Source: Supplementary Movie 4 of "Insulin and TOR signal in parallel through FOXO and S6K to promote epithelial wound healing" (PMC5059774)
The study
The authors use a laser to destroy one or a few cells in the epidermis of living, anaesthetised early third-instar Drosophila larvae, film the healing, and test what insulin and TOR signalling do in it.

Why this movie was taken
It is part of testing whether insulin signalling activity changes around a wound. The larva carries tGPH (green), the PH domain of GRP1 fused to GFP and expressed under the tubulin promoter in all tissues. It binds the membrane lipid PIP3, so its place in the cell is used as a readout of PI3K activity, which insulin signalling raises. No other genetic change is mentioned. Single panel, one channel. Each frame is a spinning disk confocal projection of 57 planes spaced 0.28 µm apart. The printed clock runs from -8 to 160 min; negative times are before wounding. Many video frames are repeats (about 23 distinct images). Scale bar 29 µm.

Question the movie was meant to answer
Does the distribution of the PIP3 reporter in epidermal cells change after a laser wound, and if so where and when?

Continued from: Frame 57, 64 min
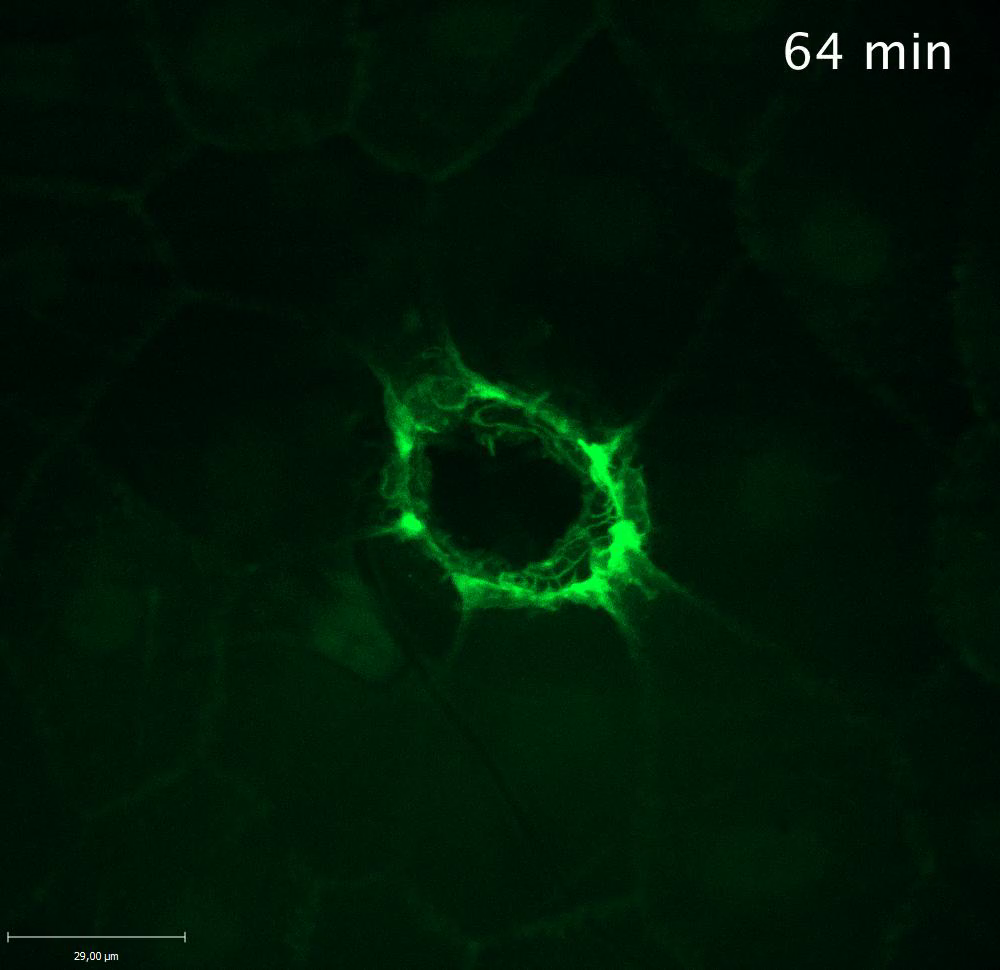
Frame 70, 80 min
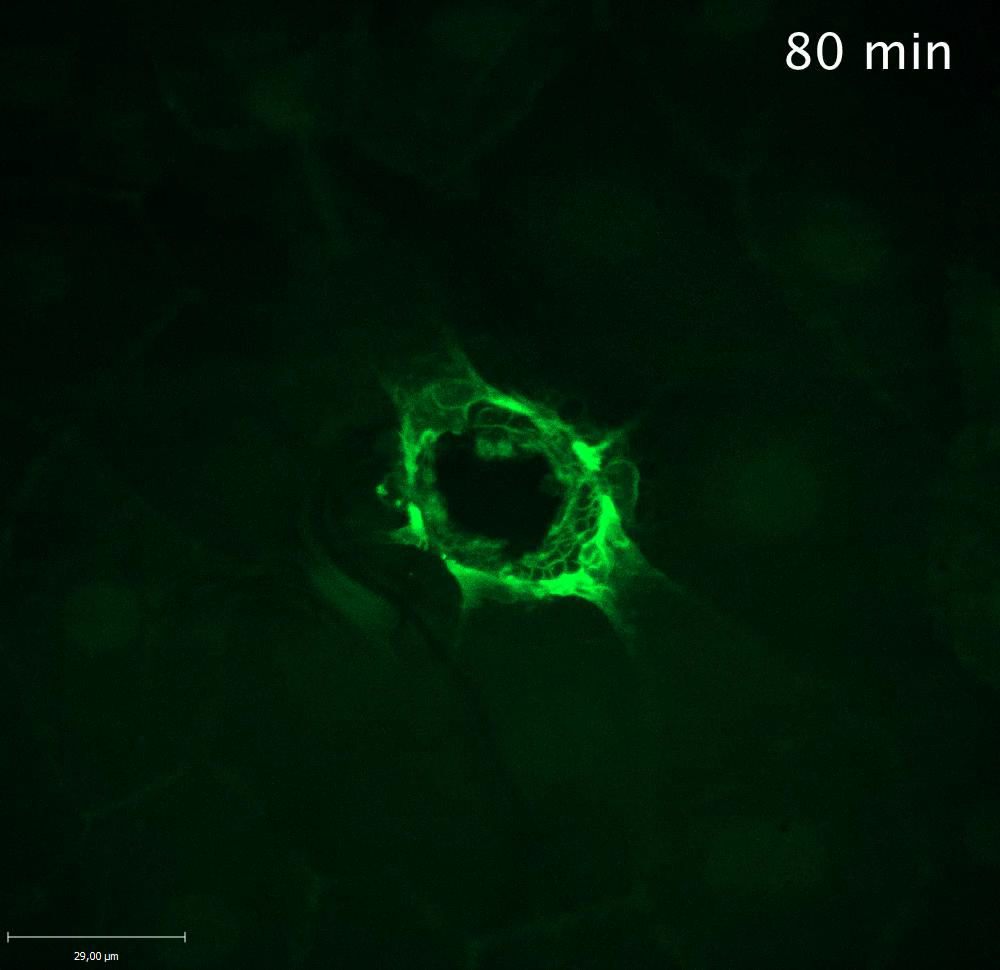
The neighbours are now closing the gap more by extending membrane than by drawing in the rim. The rim moved inward only about 1 to 1.5 µm on average in 16 min, slower than before, while the inner membrane edge advanced about 2.5 µm on each side. The opening narrowed from roughly 26 by 20 µm to 23 by 16 µm. PIP3-bearing lamellae therefore probably account for much of this progress.

On the right flank, tGPH threads now form a wider honeycomb ahead of the rim, consistent with ruffles or folds in a spreading sheet, though vacuole-like compartments are possible. The dense lower-right mass first opened into loops and then shrank, supporting crowded membrane as part of its brightness. A small tuft on the upper edge has grown into rounded lobes, perhaps a protrusion. Behind the left rim, a loop gave way to bright puncta, possibly slack membrane being internalised.

The bright body near the lower-left neighbour looks narrower, and several dark lines now meet beside it, one curving around the wound. That layout fits a tracheal terminal cell with branching gas-filled lumens, so its change of shape says little about strain in the epidermis. Distant borders have faded, perhaps through focus; PIP3 enrichment remains local.

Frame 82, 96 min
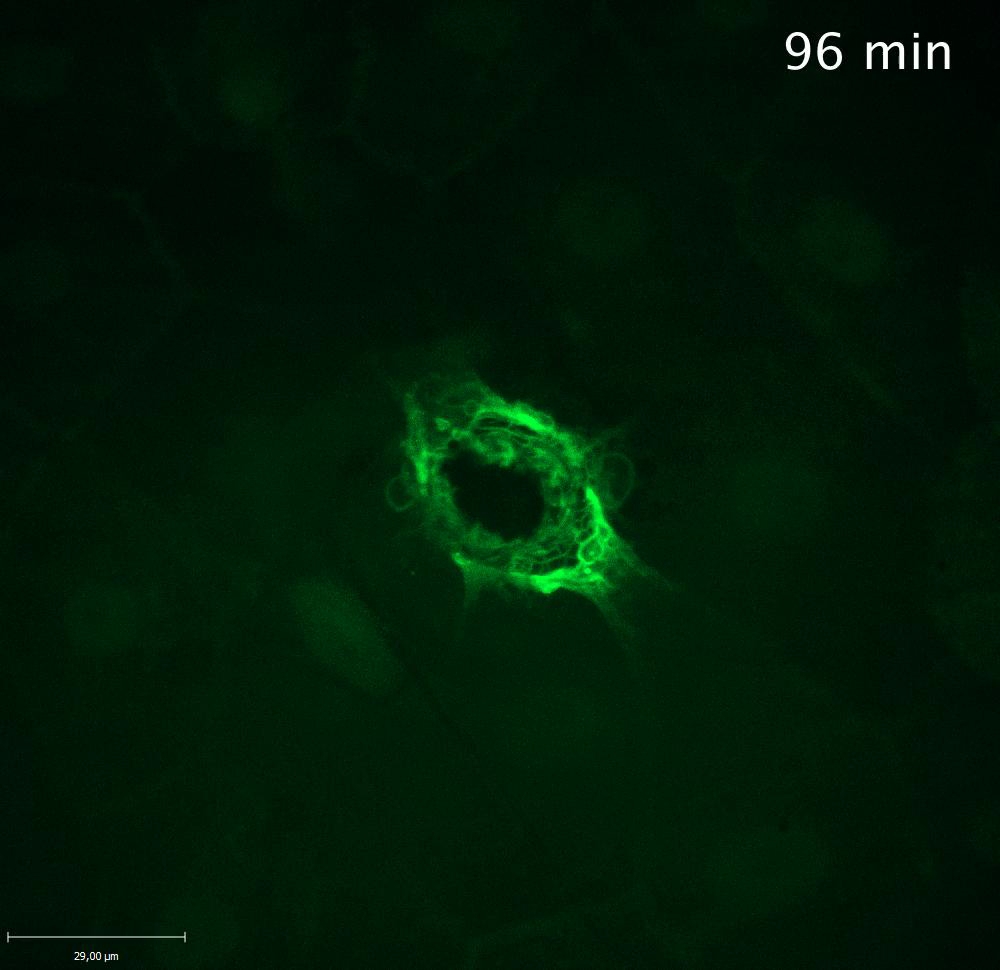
The neighbours are now closing the gap mainly by spreading PIP3-bearing membrane into it. The rim moved inward about 1 to 2 µm in 16 min, while the membrane edge ahead of it advanced slightly more than 2 µm. The opening shrank from roughly 23 by 16 µm to 17 by 10 µm, losing nearly half its area and becoming more elongated. The tuft on the upper edge has merged with the folds around it into a continuous fringe, which supports my reading of it as a protrusion.

tGPH has become less concentrated at the left and upper-right corners while the inner fringe has filled in. Bunched membrane may be unfolding into the advancing sheets, or PI3K activity may be shifting forward; bleaching alone should not be so selective.

Behind the rim, a ring about 5 µm wide has replaced the left-hand puncta, and the right-hand loop persists. These could be large endocytic compartments or slack folds. A compact bright body on the upper-left front appeared and largely faded within the interval, so membrane turnover there is probably rapid.

The probable tracheal cell near the lower-left neighbour has broadened again and shifted by several micrometres while distant epidermal borders stayed in place. It therefore seems to move independently of the epidermal sheet, perhaps with muscle or whole-body movement.

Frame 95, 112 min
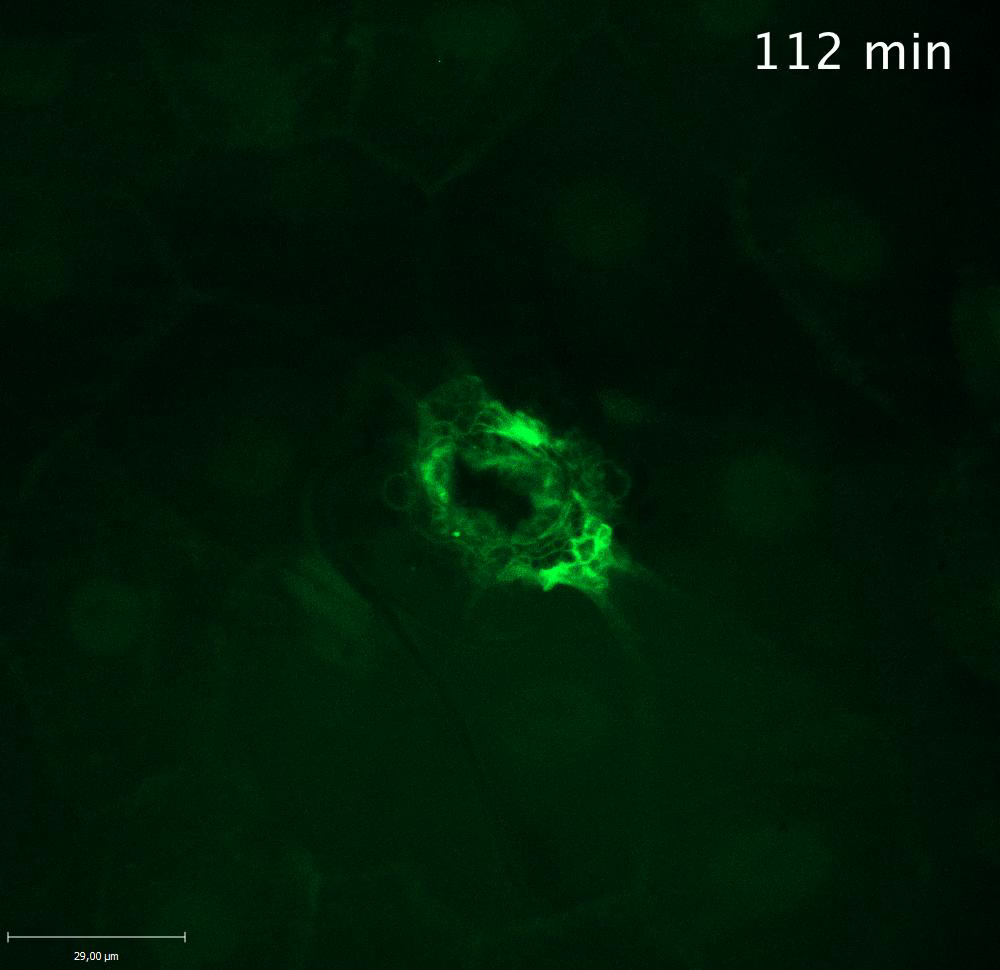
The neighbours keep closing the gap by spreading membrane and drawing in part of the rim. Over 16 min the left and upper rim moved inward about 2 to 3 µm, while the lower and lower-right rim barely moved. The opening narrowed from roughly 10 µm to 6 or 7 µm across its short axis but only from about 17 to 14 µm lengthwise, so it is becoming a slit. The upper and right-hand cells show a broad, diffuse tGPH-bearing sheet at the gap, so PIP3-rich membrane remains at the leading edge.

Behind that edge, tGPH has faded at the lower-left corner and along its adjoining border, while the lower-right corner stays intense and its meshes have opened into compartments a few micrometres wide. Similar compartments now fill the upper-left front. Membrane is probably being reorganised there, as folds or vacuoles. The two flanking rings persist but have dimmed; lasting this long makes brief ruffles unlikely.

The probable tracheal cell near the lower-left neighbour is narrow and streaked again and its dark branch is sharper, a change more likely due to its own movement and focus than to strain in the epidermis. PIP3 enrichment remains local.

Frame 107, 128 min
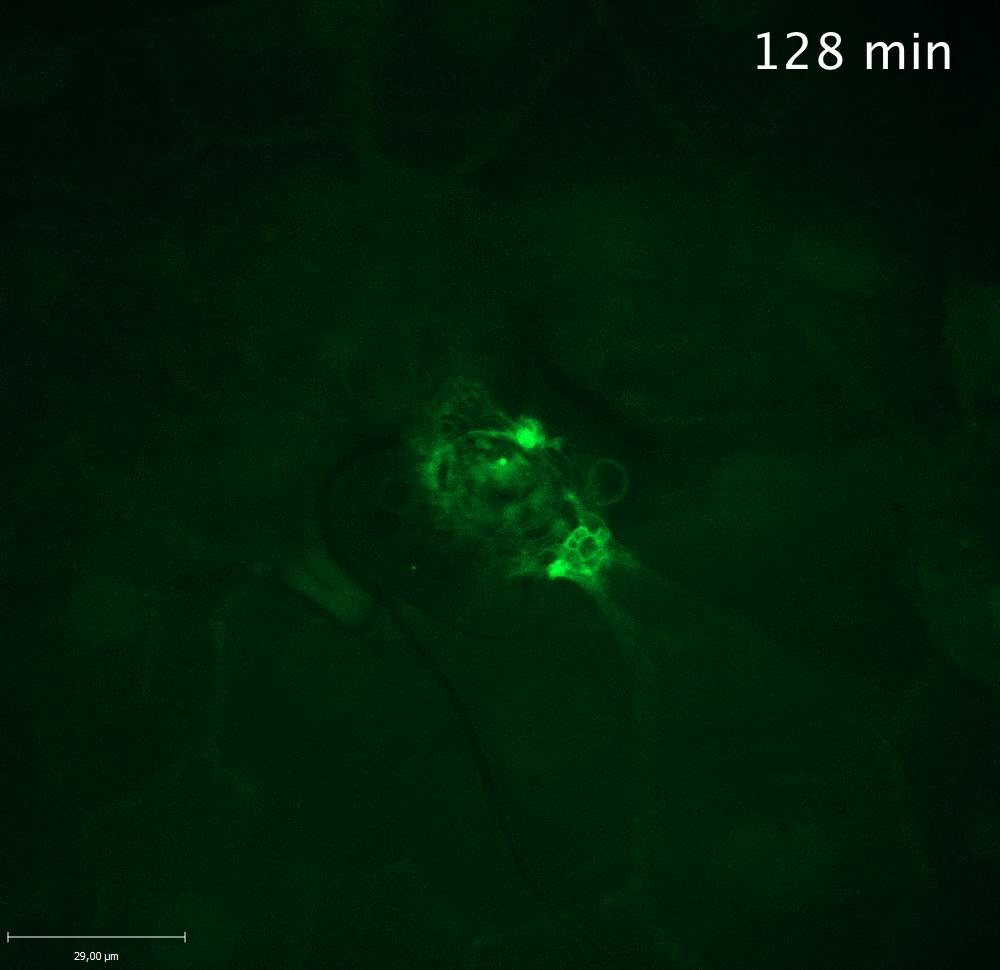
The neighbours have now covered almost all of the gap. The opening was a narrow slit at 120 min, and by 128 min mottled tGPH-bearing membrane fills it, leaving only small dark patches. The rim moved far less than the membrane edge, so the last step was spreading, with sheets from opposite sides probably meeting or overlapping. A projection cannot show whether they have rebuilt junctions or a sealed barrier.

PIP3 enrichment is falling along much of the old rim, especially on the left, as the free edge disappears. This fits a PI3K response sustained by the open edge, although focus and bleaching could contribute. The decline is uneven: the upper edge has condensed into a compact knot, and the lower-right corner keeps its bright mesh. That mesh has held its compartments for 16 min, and the right-hand ring is now rounder and complete, so vacuole-like compartments look likelier than ruffles; the left-hand ring has faded.

The dark lines near the lower-left neighbour are now sharp enough to show several branches meeting at the small bright body, while that neighbour's own round nucleus lies beside it. This strengthens the reading of a tracheal terminal cell. A blurred dark band has also appeared on the upper-right side; it could be another trachea or a fold, and it does not show that the tissue is being pulled.

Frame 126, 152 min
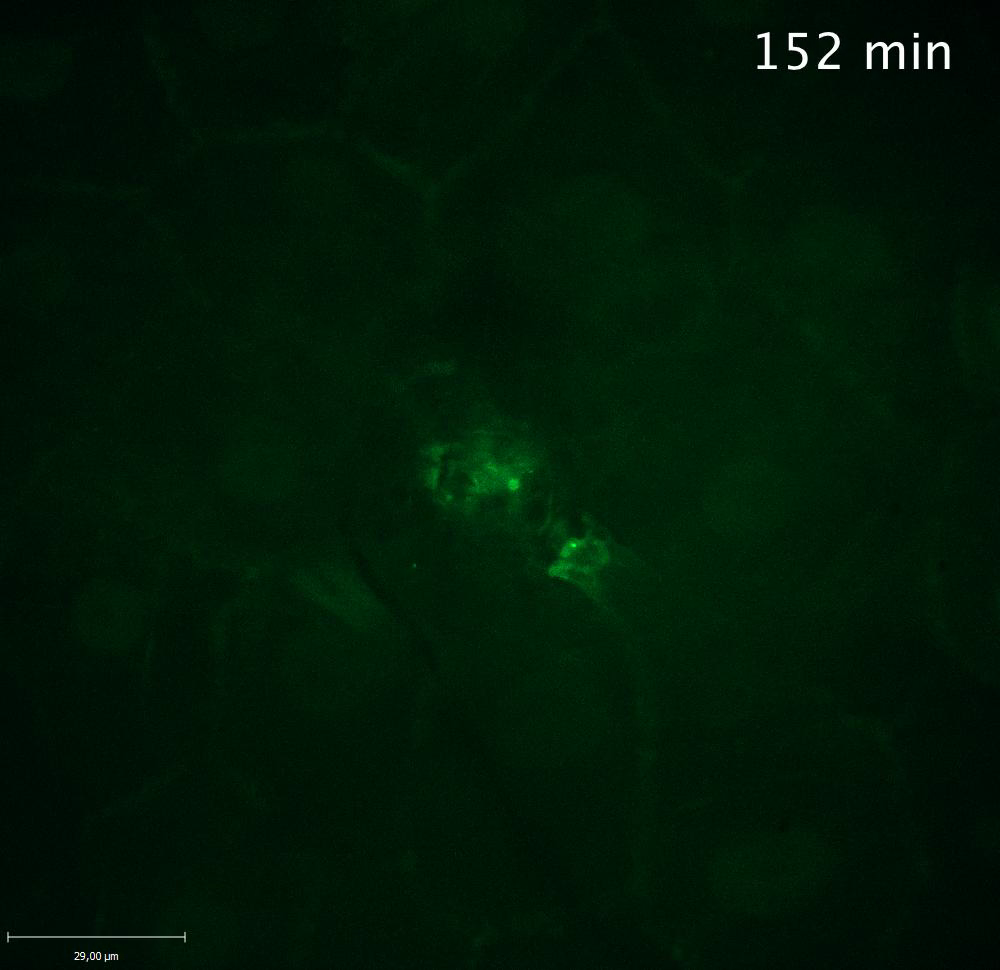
The neighbours are winding down the wound-edge PIP3 response now that the gap is covered. Through 136 and 144 min, tGPH faded along what remained of the old rim, and by 152 min it persists mainly as a dim central patch and a smaller cluster at the lower-right corner. Some distant borders and nuclei became clearer over the same period, so bleaching alone is an unlikely cause; focus may still contribute. Falling PI3K activity, faster PIP3 removal or unfolding of crowded membrane could each lower the signal.

Leftover membrane is probably being cleared too. The upper knot has dispersed, the right-hand ring has faded away, and the corner mesh has simplified into fewer, larger compartments. A compact body appeared in the central patch at 144 min and then dimmed, perhaps as internalised membrane.

No large opening has returned, although restored junctions cannot be seen. The blurred upper-right band was gone by 136 min, so it was a brief change in focus or position. The tracheal branch near the lower-left neighbour was still sharp at 144 min and only then blurred, so neither feature shows the epidermis relaxing.

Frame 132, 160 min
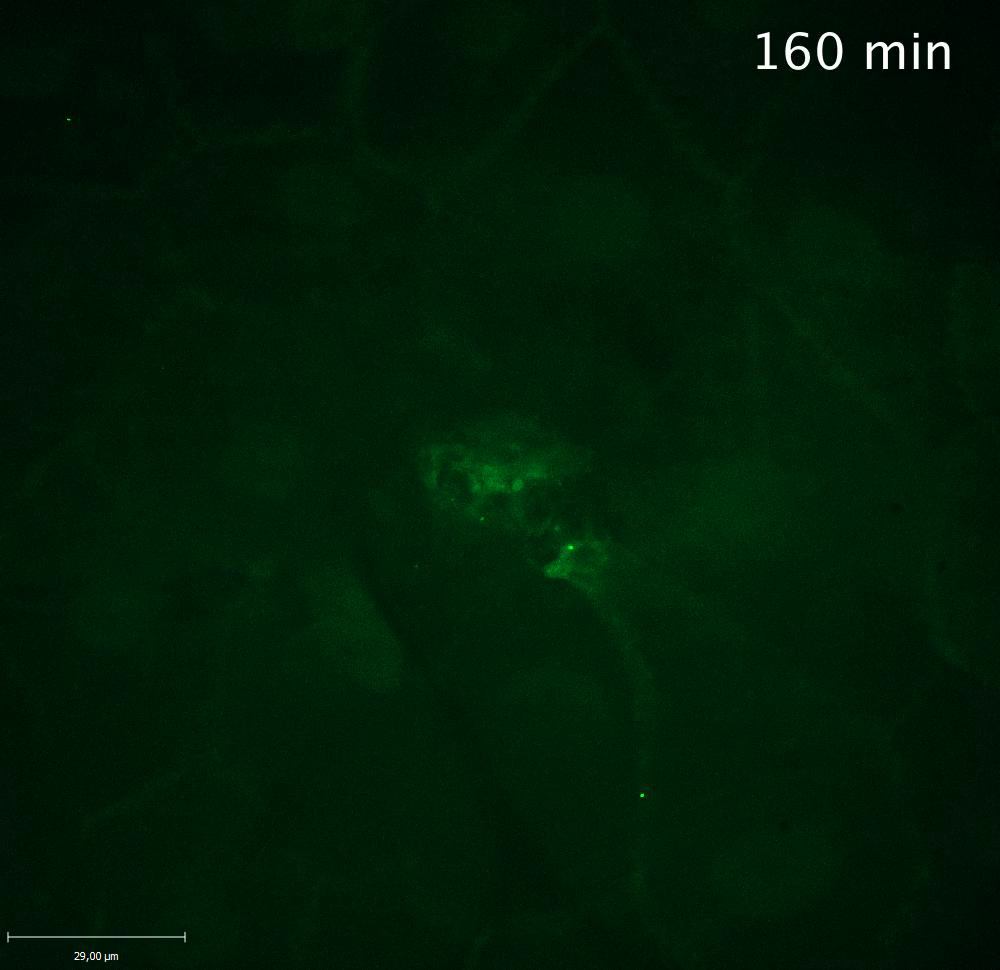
The neighbours are still letting the wound-edge PIP3 response decline, more slowly now. The lower-right cluster has dimmed and its compartment walls are less distinct, while the central patch is slightly dimmer and more diffuse, spreading toward the right. Membrane crowded during closure is probably still flattening or being internalised, and a small rounded body persists in the patch. No large opening has reappeared, but the dark compartments left in the patch mean a complete seal cannot be claimed.

A cell border is now traceable outward from the lower-right cluster, perhaps through focus, as some upper borders also sharpened. The probable tracheal cell near the lower-left neighbour looks broader and has shifted, beside a blurred dark branch, so it is still moving or drifting in focus independently of the healing front.

Overall, tGPH redistributed locally: it marked wound-facing membranes by 8 min, followed the closing front and fell after coverage. This supports local PI3K activity, with membrane folding adding signal; insulin receptor involvement needs a genetic test.

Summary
The larval epidermis heals a lost cell by reshaping its non-dividing neighbours. At -8 min tGPH was weak along all borders, suggesting low resting PI3K activity. After the laser hit at 0 min, the target cell lost its contents. By 8 min the neighbours had enriched tGPH on their wound-facing membranes, and by 16 min these formed a bright, continuous band, although the gap had hardly shrunk.

Clear inward movement was visible by 32 min. A taut tGPH line between corners at 40 to 48 min suggests a contracting cable. Actomyosin was not imaged here, though another movie of this study shows a myosin ring at a single-cell wound edge. PIP3-bearing folds reached ahead of the line. From 64 to 96 min the membrane edge advanced faster than the rim, which still crept inward. By 112 min the opening was a slit about 6 to 7 µm wide. Membrane covered nearly all of it by 128 min. tGPH then declined, leaving dim patches at 160 min. PIP3 probably helps build the protrusions, as PI3K does through Rac and Cdc42 in frog embryo wounds (PMC3820245), but this movie tests neither that link nor barrier repair.

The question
Yes: the reporter's distribution changes, and the movie answers where and when clearly for this one wound. Wound-facing borders stood out about as much as distant ones at -8 and 0 min, roughly five times more at 8 min and about eleven times more at 16 min. The 32 to 112 min frames show tGPH following the closing front, strongest at corners and in inner folds, and 128 to 160 min show its decline after coverage. A second tGPH wound in this study also has a bright ring by 8 min.

As evidence for PI3K activity the answer is good but partial, because folded membrane, focus and bleaching alter brightness. At a wound marked with the membrane marker Src-GFP, in a different larva, the edge stood out only about 1.4 times as much as other borders at 16 min, so piled-up membrane alone probably explains a small part. For insulin signalling specifically, the movie is only consistent with involvement, since it manipulates neither the receptor nor PI3K.

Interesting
Ring-like compartments a few micrometres wide formed behind the front, and some persisted for tens of minutes (clear at 112 min). They could be large endocytic vacuoles, or folds. I moderately favour vacuoles for the longest-lived, because another movie of this study, with a cytoplasmic reporter, shows a round dark compartment beside a closing edge. Fluid dextran uptake, Rab5 or Rab7 markers and unprojected stacks would separate these.

tGPH concentrated where two neighbours met the wound, tapering along their shared border (48 min). The pattern is certain; its cause is not. Junctional tension could promote PI3K activity, or contraction could bunch membrane. A PIP3-blind tGPH mutant, a general membrane marker in the same cells and laser cuts of the rim would help.

A small bright body near the lower-left neighbour shifted by several micrometres between frames, beginning before any closure, while epidermal borders stayed in place. It is not that neighbour's nucleus, which is visible separately, and at 128 min branched dark lines meet beside it. A tracheal terminal cell with gas-filled lumens is the likeliest identity, with moderate confidence. Its movement probably reflects the body beneath the epidermis; a tracheal marker and brightfield imaging would test this, and show whether trachea ever respond to such wounds.

